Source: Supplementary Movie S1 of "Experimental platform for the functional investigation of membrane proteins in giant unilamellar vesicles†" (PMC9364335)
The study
The authors compare ways to make giant unilamellar vesicles (GUVs, cell-sized artificial lipid vesicles), fix them to a slide through biotin-streptavidin, test how tight they are, and bring in membrane proteins by mixing them with small vesicles (SUVs) of opposite charge. There are no living cells.

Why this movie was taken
It follows the mixing step directly in the microscopy well, in buffer with salt (10 mM MOPS-BTP pH 7.4, 100 mM NaCl, 200 mM glucose). The GUVs are negatively charged (they contain DOPG), immobilized, and described as unlabeled for these experiments. The SUVs are protein-free, positively charged (they contain DOTAP) and carry a rhodamine-labeled lipid, so the fluorescence (shown yellow-orange) reports where that lipid is, including in SUVs free in solution. SUVs were added after 6 s. One field, 40x objective, 1 s intervals for 60 s, played at 5 frames per second; the clock is printed in the frames and the usable frames begin at 7 s. Scale bar 50 µm. Not stated: which method made these GUVs.

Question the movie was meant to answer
After the SUVs are added, how is the labeled lipid distributed between the solution and the GUVs over time?

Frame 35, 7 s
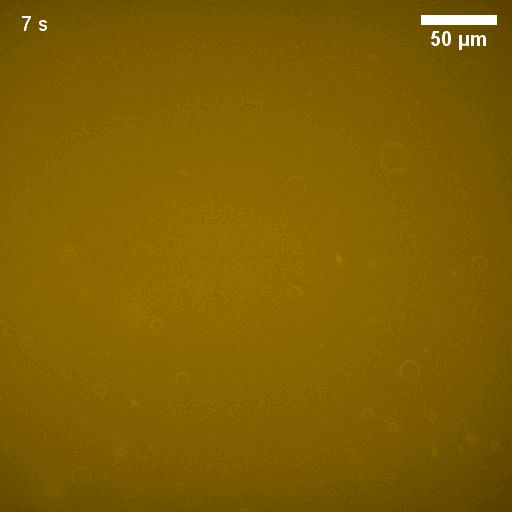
The system is a minimal model of membrane fusion, made of lipid and buffer with no cells or proteins. The GUVs, anionic through DOPG and tethered to the slide by biotin-streptavidin, are the acceptor membranes, while the much smaller SUVs carry cationic DOTAP and the rhodamine lipid. Opposite charges draw the bilayers together. In other charge-mediated systems, contact can lead to docking, hemifusion (outer leaflets merge) or full fusion, which is how membrane proteins would be delivered. The 100 mM NaCl partly screens this attraction, so the experiment asks how readily labeled lipid still moves from solution to the GUVs.

About one second after addition, the SUVs have already spread through the well, and most of the rhodamine lipid is probably still in suspension, giving a nearly even haze across the field. The GUVs, scattered and roughly 7 to 20 µm across, stand out only as faint rims barely above that haze. Because they were unlabeled, the rims suggest that some SUVs have already reached their membranes, although without a pre-addition frame a weak optical edge cannot be excluded. Rim signal alone cannot separate docked SUVs from merged lipid. GUV interiors look about as bright as their surroundings, but out-of-focus SUV light could account for that, so it does not show leakage.

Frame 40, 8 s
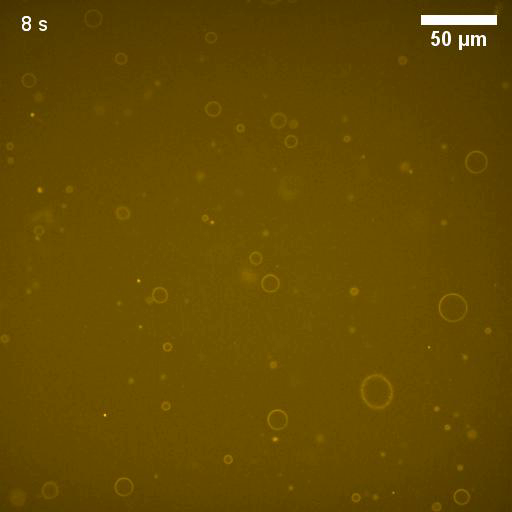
The GUVs are already taking up labeled lipid: within a second the haze dims by about a fifth, yet the rims rise from barely visible to sharp and continuous, and small bright spots appear. The five clearest GUVs seen at 7 s can be found again, all displaced together by about 160 µm. Their tethers therefore held, and it was the slide or viewing field that moved, perhaps jolted during addition.

In these GUVs the rim signal above the haze grows roughly four- to fivefold while most keep their width, so better focus alone is unlikely to explain it. This supports rhodamine-bearing SUVs gathering at the anionic membranes.

Capture by GUVs probably explains little of the dimming. SUVs about 100 nm across would diffuse only some micrometres in a second, too slow to empty the surrounding solution, so mixing and dilution of the added suspension are likelier. The spots could be small GUVs or SUV aggregates.

The largest GUV looks oval, its long axis about 2 µm longer than its short one, perhaps strained by flow or blurred by motion. Rims still cannot distinguish docking from fusion.

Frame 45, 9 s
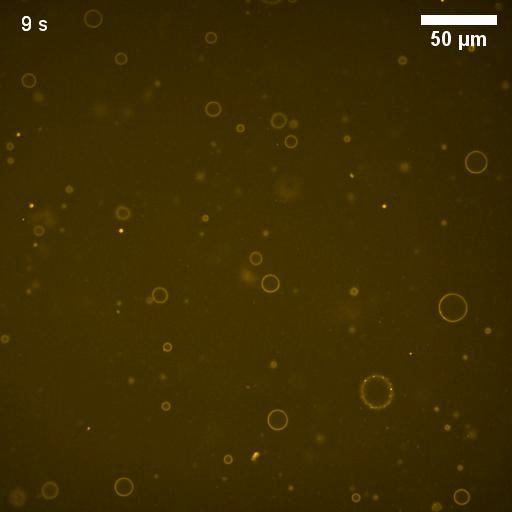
The labeled lipid keeps shifting in balance from solution to membrane. The haze falls by about 40 percent while total rim brightness drops only about a tenth, so the rim signal above the haze nearly doubles. Uniform dimming of the image could not do that, which suggests SUVs are still accumulating on the GUVs. The haze falls even far from any GUV, so mixing and dilution probably still drive most of the loss.

The GUVs hold their positions, as expected of tethered vesicles, whereas several bright specks, probably SUV aggregates, move or vanish and so are free in the fluid. Most GUVs carry smooth rims, but the large oval one becomes rounder and its rim breaks into beads. Freely merged lipid in a fluid bilayer would spread micrometres within a second, so the beads are more likely docked SUV clusters or small membrane buds. Smooth rims could be merged lipid or unresolved docked SUVs. The GUV interiors darken along with the solution, supporting out-of-focus SUV light rather than leakage.

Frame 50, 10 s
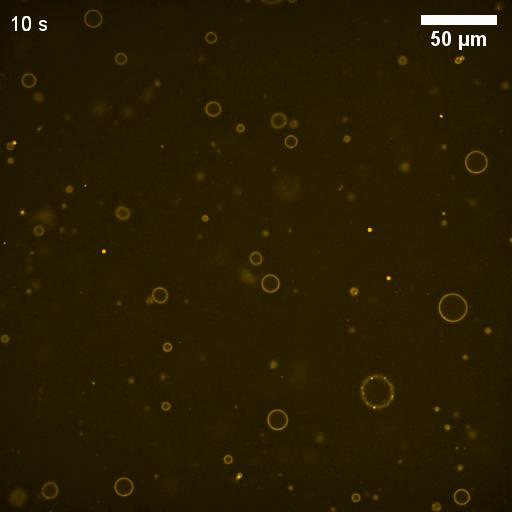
The well is still flowing, and this flow probably does most of the work of clearing free SUVs. At least half a dozen bright specks shift in roughly the same direction by about 6 to 18 µm in one second, while the tethered GUVs stay put. Diffusion would scatter micrometre-scale aggregates in all directions by only a micrometre or so, so the fluid is carrying them. Their different speeds probably reflect different heights above the slide, where drag slows the fluid.

The haze drops by roughly another third, far from GUVs as well as near them, while the rims hold their brightness. Membrane signal above background therefore rises, consistent with continued SUV capture that flow would help supply.

The large GUV stays beaded, but its brightest beads sit at different points on the rim. Attached SUV clusters may be sliding on the fluid membrane or moving in and out of focus. Other rims remain smooth, and GUV interiors darken with the solution, so nothing here indicates full fusion or leakage.

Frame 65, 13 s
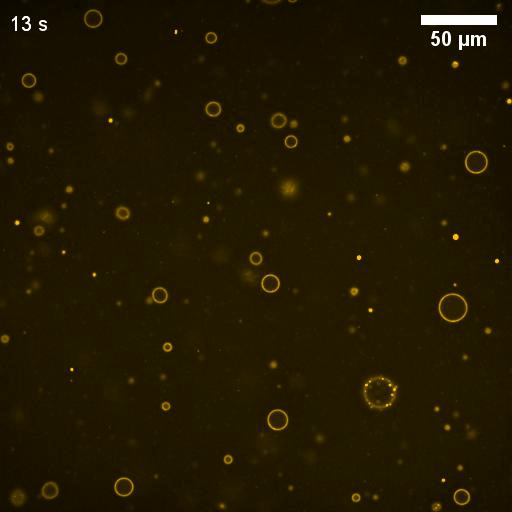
The GUVs keep gaining labeled lipid, and now even their total rim brightness climbs, by about 40 percent, while the surrounding haze falls further. Blurred vesicles above or below the focal plane brighten too, so sharper focus is not the cause. This strengthens the earlier evidence that cationic SUVs are accumulating on the anionic membranes. Most rims stay smooth with dark interiors and little change in diameter, which fits either densely docked SUVs or merged lipid.

The flow that brings fresh SUVs persists but is weakening: several specks that can be followed slow from about 7 to 4 µm per second. As stirring dies away, diffusion probably takes over more of the supply.

The large beaded GUV behaves differently. It drifts about 2 µm while its neighbours stay fixed, so its tethering is probably looser, and its in-focus outline narrows slightly. It also carries more, brighter beads, some now across its face. Its membrane is probably collecting SUV clusters or forming small buds, rather than letting all the label spread evenly.

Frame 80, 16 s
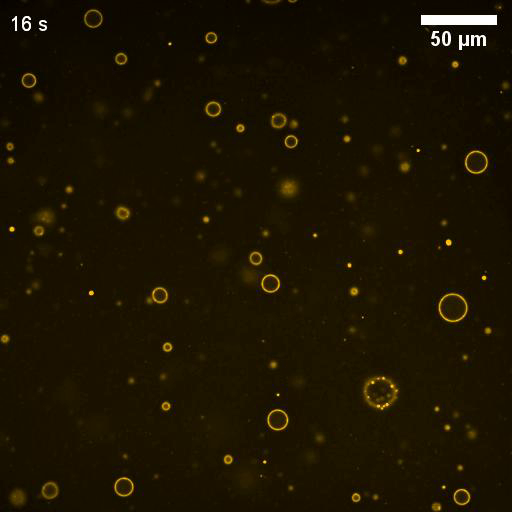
The GUVs keep taking up labeled lipid while the solution empties. Their rims brighten again over these three seconds, most clearly on the large smooth GUVs, as the haze drops a little more. The haze is now low and falling slowly, so the rim gain probably comes from SUVs arriving faster than any leave, or from docked SUVs merging their lipid into the membrane. Rim brightness cannot separate these. Interiors stay dark and diameters unchanged, with no sign of rupture.

Flow still carries free aggregates in a shared direction, but the ones that can be followed now average about 2 to 5 µm per second, unevenly from second to second. Convection is therefore weak but not over.

The beaded GUV has nearly stopped drifting, though its beads keep rearranging along the rim and across its face. Clusters moving on a fluid membrane would explain this. That neighbouring GUVs remain smooth suggests a difference in this membrane, perhaps in its tension or lipid composition, rather than in SUV supply.

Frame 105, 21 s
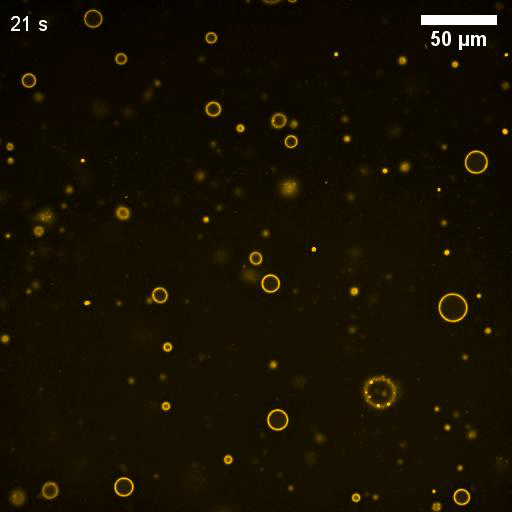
The GUVs continue to take up labeled lipid, now from a nearly emptied solution. Over these five seconds the rims of the large smooth GUVs brighten gradually and modestly, while the remaining haze falls only slightly. Probably SUVs still in suspension keep binding to sites left on the anionic membranes, although docked SUVs passing lipid into the bilayer could also contribute if rhodamine was self-quenched in the SUVs, which is not stated.

The bulk flow has slowed further: most aggregates that can be followed throughout drift about 5 to 9 µm in total, or 1 to 2 µm per second. They still share a direction, so this is not diffusion alone. Other aggregates enter or leave the focal plane, so vertical movement continues too.

The beaded GUV now holds its place and size, but its beads keep changing position, with fewer across its face. This favours mobile clusters over fixed patches. The large smooth GUVs also keep their diameters and dark interiors, so uptake is not visibly rupturing them.

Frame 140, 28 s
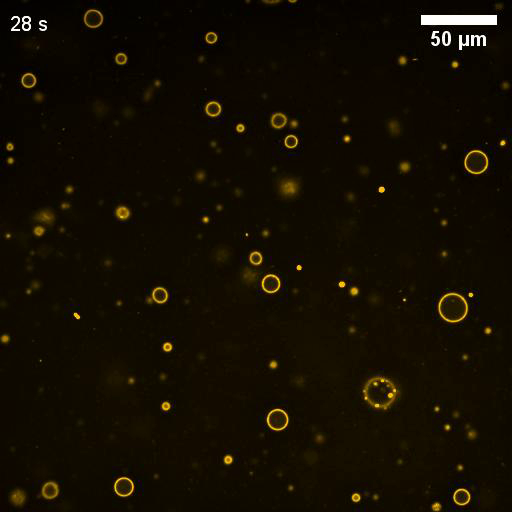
The GUVs appear to be nearing a plateau in lipid uptake: over these seven seconds the rims of the large smooth GUVs gain only about a tenth, while the remaining haze thins slightly. Few free SUVs probably remain near them, or the anionic sites are filling; brightness alone cannot tell which.

The smooth GUVs are no longer quite uniform. Small bright bumps appear on the rim of the largest one from 23 to 27 s and on the second-largest at 25 to 27 s, change place from second to second, then fade. They are probably mobile SUV clusters or small buds like those on the beaded GUV. The second-largest GUV also widens in section by about 3 percent, through added area, relaxing tension or a shift in the focused level.

The beaded GUV reorganizes more. Its many small beads give way to fewer, larger ones, including a prominent one over its face, with a more continuous rim between them. Clusters or buds are probably coalescing, though beads also move through focus.

Free aggregates still drift together at about 1 to 2 µm per second. An elongated one, probably a joined pair, turns as it travels.

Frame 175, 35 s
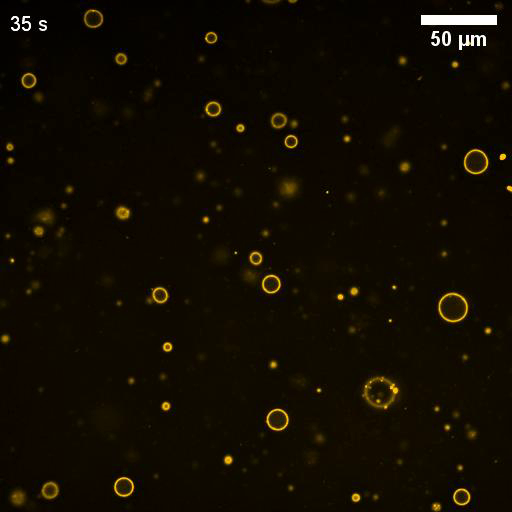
The GUVs have reached an apparent plateau in uptake: over these seven seconds the rims of the large smooth ones gain at most a few percent, and the thin haze hardly changes. Local depletion and filled binding sites remain equally possible. Interiors stay dark.

The second-largest smooth GUV now becomes slack. Its outline flexes from second to second two to three times more than before and its centre jitters by 0.1 to 0.2 µm, while some neighbours stay still, so this is not image shake. Its section also widens to about 15 µm. Lipid added by fusion lowers tension and sets membranes fluctuating in other anionic GUVs mixed with cationic liposomes [PMC11947515]. That would fit here, but loosened attachment or osmotic change could also do it.

Free aggregates are not readily captured. One hovers within a few micrometres of the largest smooth GUV, then leaves focus by 32 s without leaving a bead on its rim. Sideways flow is unsteady.

On the beaded GUV, the prominent bead over its face reaches the rim by 31 s, where a clump persists. Separate beads remain visible within it, so clusters are gathering without fully merging.

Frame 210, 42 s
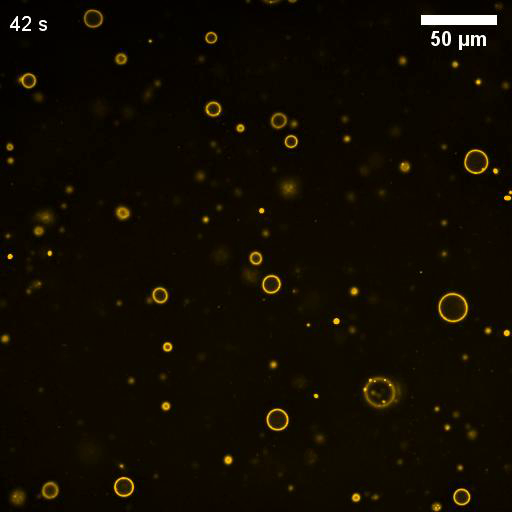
The GUVs stay at their uptake plateau, since their rims neither brighten nor fade measurably and the haze has almost stopped changing. Lipid that has reached the membranes is therefore not coming off in bulk, and dark interiors still argue against rupture. The second-largest smooth GUV remains slack, looking briefly angular at 36 to 37 s before rounding up again, as a membrane with spare area would.

The beaded GUV keeps redistributing its clusters. The clump stays on one side of its rim until 41 s but is gone from there by 42 s, leaving a smoother rim with a blurred glow just outside it and small beads elsewhere. It probably moved out of focus, although detachment is possible.

Small spots also come and go on smooth GUVs. One sits on the rim of a 12 µm GUV at 40 s only, one appears on the largest GUV at 41 s only, and one lies just inside the rim of the slack GUV at 41 to 42 s. They may be arriving aggregates or, where they point inward, small buds. Weak flow still delivers aggregates: one travels about 16 µm, and another closes from roughly 10 to 6 µm from the slack GUV.

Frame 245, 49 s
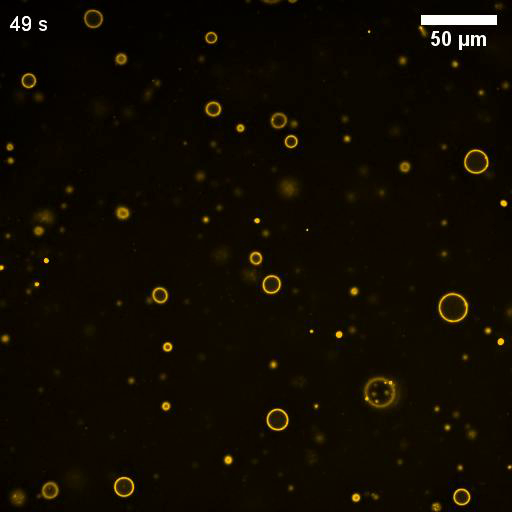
The smooth GUVs hold their uptake plateau: over these seven seconds their rims, the thin haze and their dark interiors show no clear change. Label already on the membranes therefore stays there, although the slack GUV keeps flexing.

The aggregates behave differently, with brief contacts more common than lasting capture. The spot just inside the slack GUV's rim stays until about 44 s, shifting along it, and has faded by 46 s. Another spot appears on the largest GUV's rim at 48 s and leaves only a faint thickening at 49 s. Either could have left focus. The aggregate that had been closing on the slack GUV comes within about 4 µm by 47 s, then blurs out without leaving a bead. Aggregates may already have neutralized charge, or simply be carried past. Most trackable ones drift about 2 to 9 µm, roughly 1 µm per second, and the elongated one tumbles as it goes.

On the beaded GUV, the beads along the rim thin out to a few while several sit over its face. The clump has not returned to the rim, but the blurred glow outside it persists. Clusters are evidently still mobile on this membrane, without spreading into it as an even coat.

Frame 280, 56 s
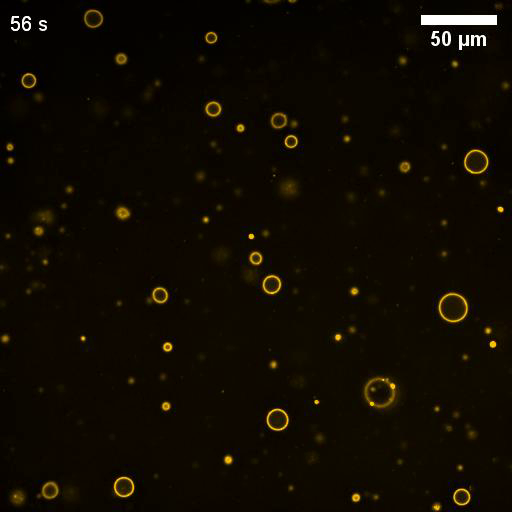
The smooth GUVs stay at their plateau, with rim brightness within a few percent, and haze and dark interiors unchanged, so labeled lipid is neither building up nor coming off visibly. Their membranes are not all static: the slack GUV still flexes, and a 12 µm GUV begins to flex too while its section widens by about 2 percent. Spare membrane or loosening attachment could explain this, as could a shift in the focused level for the widening.

Rim contacts recur. A spot sits on the largest smooth GUV at 50 s and again nearby at 55 s, each gone a second later, and a small bump lies inside the slack GUV's rim at 54 to 55 s. These could be one cluster sliding in and out of focus, or separate passers-by, so lasting capture is still not shown. Aggregates that can be followed drift only about 2 to 5 µm, one about 11 µm, mostly in a shared direction.

On the beaded GUV, several beads gather on one side of the rim, and from 52 s one brighter bead dominates there. Beads over its face fall from several to one or two. Clusters probably meet, overlap or coalesce on the fluid membrane, although some could have left focus. Small beads remain on the rim, so consolidation is incomplete.

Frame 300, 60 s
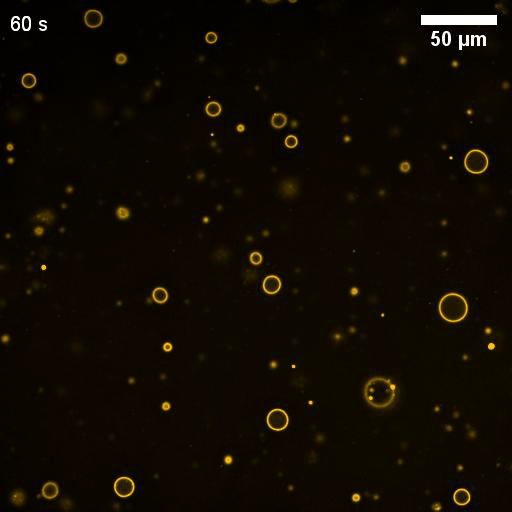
The smooth GUVs end the movie on their uptake plateau, with rims, thin haze and dark interiors steady. Most net transfer came early: the rims reached half of their final signal above the haze by about 12 s, and since 42 s they have lost only about 3 percent. Rims still cannot tell docked SUVs from merged lipid, and dark interiors do not exclude small leaks.

Several smooth GUVs look slacker than at the start. The second-largest and a 12 µm one still flex, and an 11 µm one is slightly oval and has crept about 1 µm, whereas others are still. Lipid added to some membranes is a plausible cause, unproven here.

The beaded GUV remains dynamic. Its dominant bead stays on the rim while small neighbours change each second. Between 59 and 60 s a bead on the opposite rim appears about 4 µm inward, joining another over the face. A mobile cluster sliding away from the focused equator probably explains this, though a different bead could have entered focus. Consolidation is thus not a steady trend.

Free aggregates persist, and those that can be followed creep only about 1 to 3 µm in three or four seconds. They coexist with labeled GUVs rather than being swept up by them.

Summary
Anionic GUVs collect labeled lipid from cationic SUVs, with opposite charges probably drawing the membranes together and fluid flow supplying SUVs. At 7 s, about one second after addition, rhodamine haze fills the well and GUV rims are barely visible. By 8 s the field has shifted by about 160 µm, but the same GUVs can be found again, and their rims already stand out roughly four to five times more above the haze. By 10 s the haze has fallen steeply, even far from GUVs, so mixing and dilution probably explain most of the loss. From 10 to 21 s smooth rims brighten while the haze thins, showing real membrane gain; half of the final rim signal is reached by about 12 s. Gain slows after 21 s, and from 35 to 60 s rims stay bright above a thin, nearly steady haze. The large GUVs stay tethered and unruptured, with dark interiors, but some begin to flex or widen after about 25 s. One large GUV carries mobile beads, brief spots appear on other rims, and free aggregates drift past throughout. Docking, hemifusion and full fusion remain indistinguishable.

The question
The labeled lipid starts mostly in solution and ends concentrated on the GUV membranes, with little diffuse signal left and some in free aggregates. The 7 s and 10 s frames show solution signal falling, 8 s and 21 s show rims gaining signal, and 42 s and 60 s show retention within about 3 percent. A GUV lying out of focus and too dim to saturate the display levels off in the same way, so the plateau is not just display saturation. The movie therefore answers clearly how the visible distribution changes, but only partly why. Mixing contributes to the early haze loss, so it cannot be equated with uptake. The frames before 7 s are blank and give no baseline, and there is no GUV-only or neutral-SUV control here, so neither charge dependence nor fusion is proven. Among small vesicles of opposite charge, more than about 60 mM KCl abolished full fusion but still allowed aggregation and lipid mixing [PMC5059690]; at 100 mM NaCl, docking or hemifusion could therefore account for these rims.

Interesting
Some smooth GUVs change mechanically after loading. The second-largest widens from about 14.2 to 15 µm and its outline flexes several times more from about 28 s, while some neighbours stay still. Fusion adds area, lowers tension and causes such fluctuations in other GUVs [PMC11947515]. I am sure of the flexing; the cause could also be osmotic change or loosened attachment, and focus shift could contribute to the widening. Confocal stacks with a content-mixing assay would test it.

The beaded GUV changes from many small rim beads at 13 s to fewer, larger ones on a more continuous rim at 60 s, while its neighbours show only brief spots. Between its beads the late rim carries about 70 percent of the signal of smooth rims. SUV clusters or buds may coalesce, or some lipid may spread. I am sure of the difference, not the mechanism; only one GUV shows it. Separate dyes for GUV and SUV lipid would help.

Free aggregates approach or touch GUVs, mostly without lasting capture. They may be charge-neutralized, perhaps by anionic lipid from broken GUVs, or simply carried past. I am moderately sure, since focus loss confuses it and some spots could be one cluster sliding. Measuring aggregate charge, and repeating without GUVs or flow, would help.

Some small GUVs narrow gradually from about 10 s, and at least one looks hollow at 21 s but nearly filled by 35 s. Focus drift or settling is likeliest; internalized membrane is possible but uncertain. Confocal stacks, with a soluble outside dye to check leakage, would distinguish these.

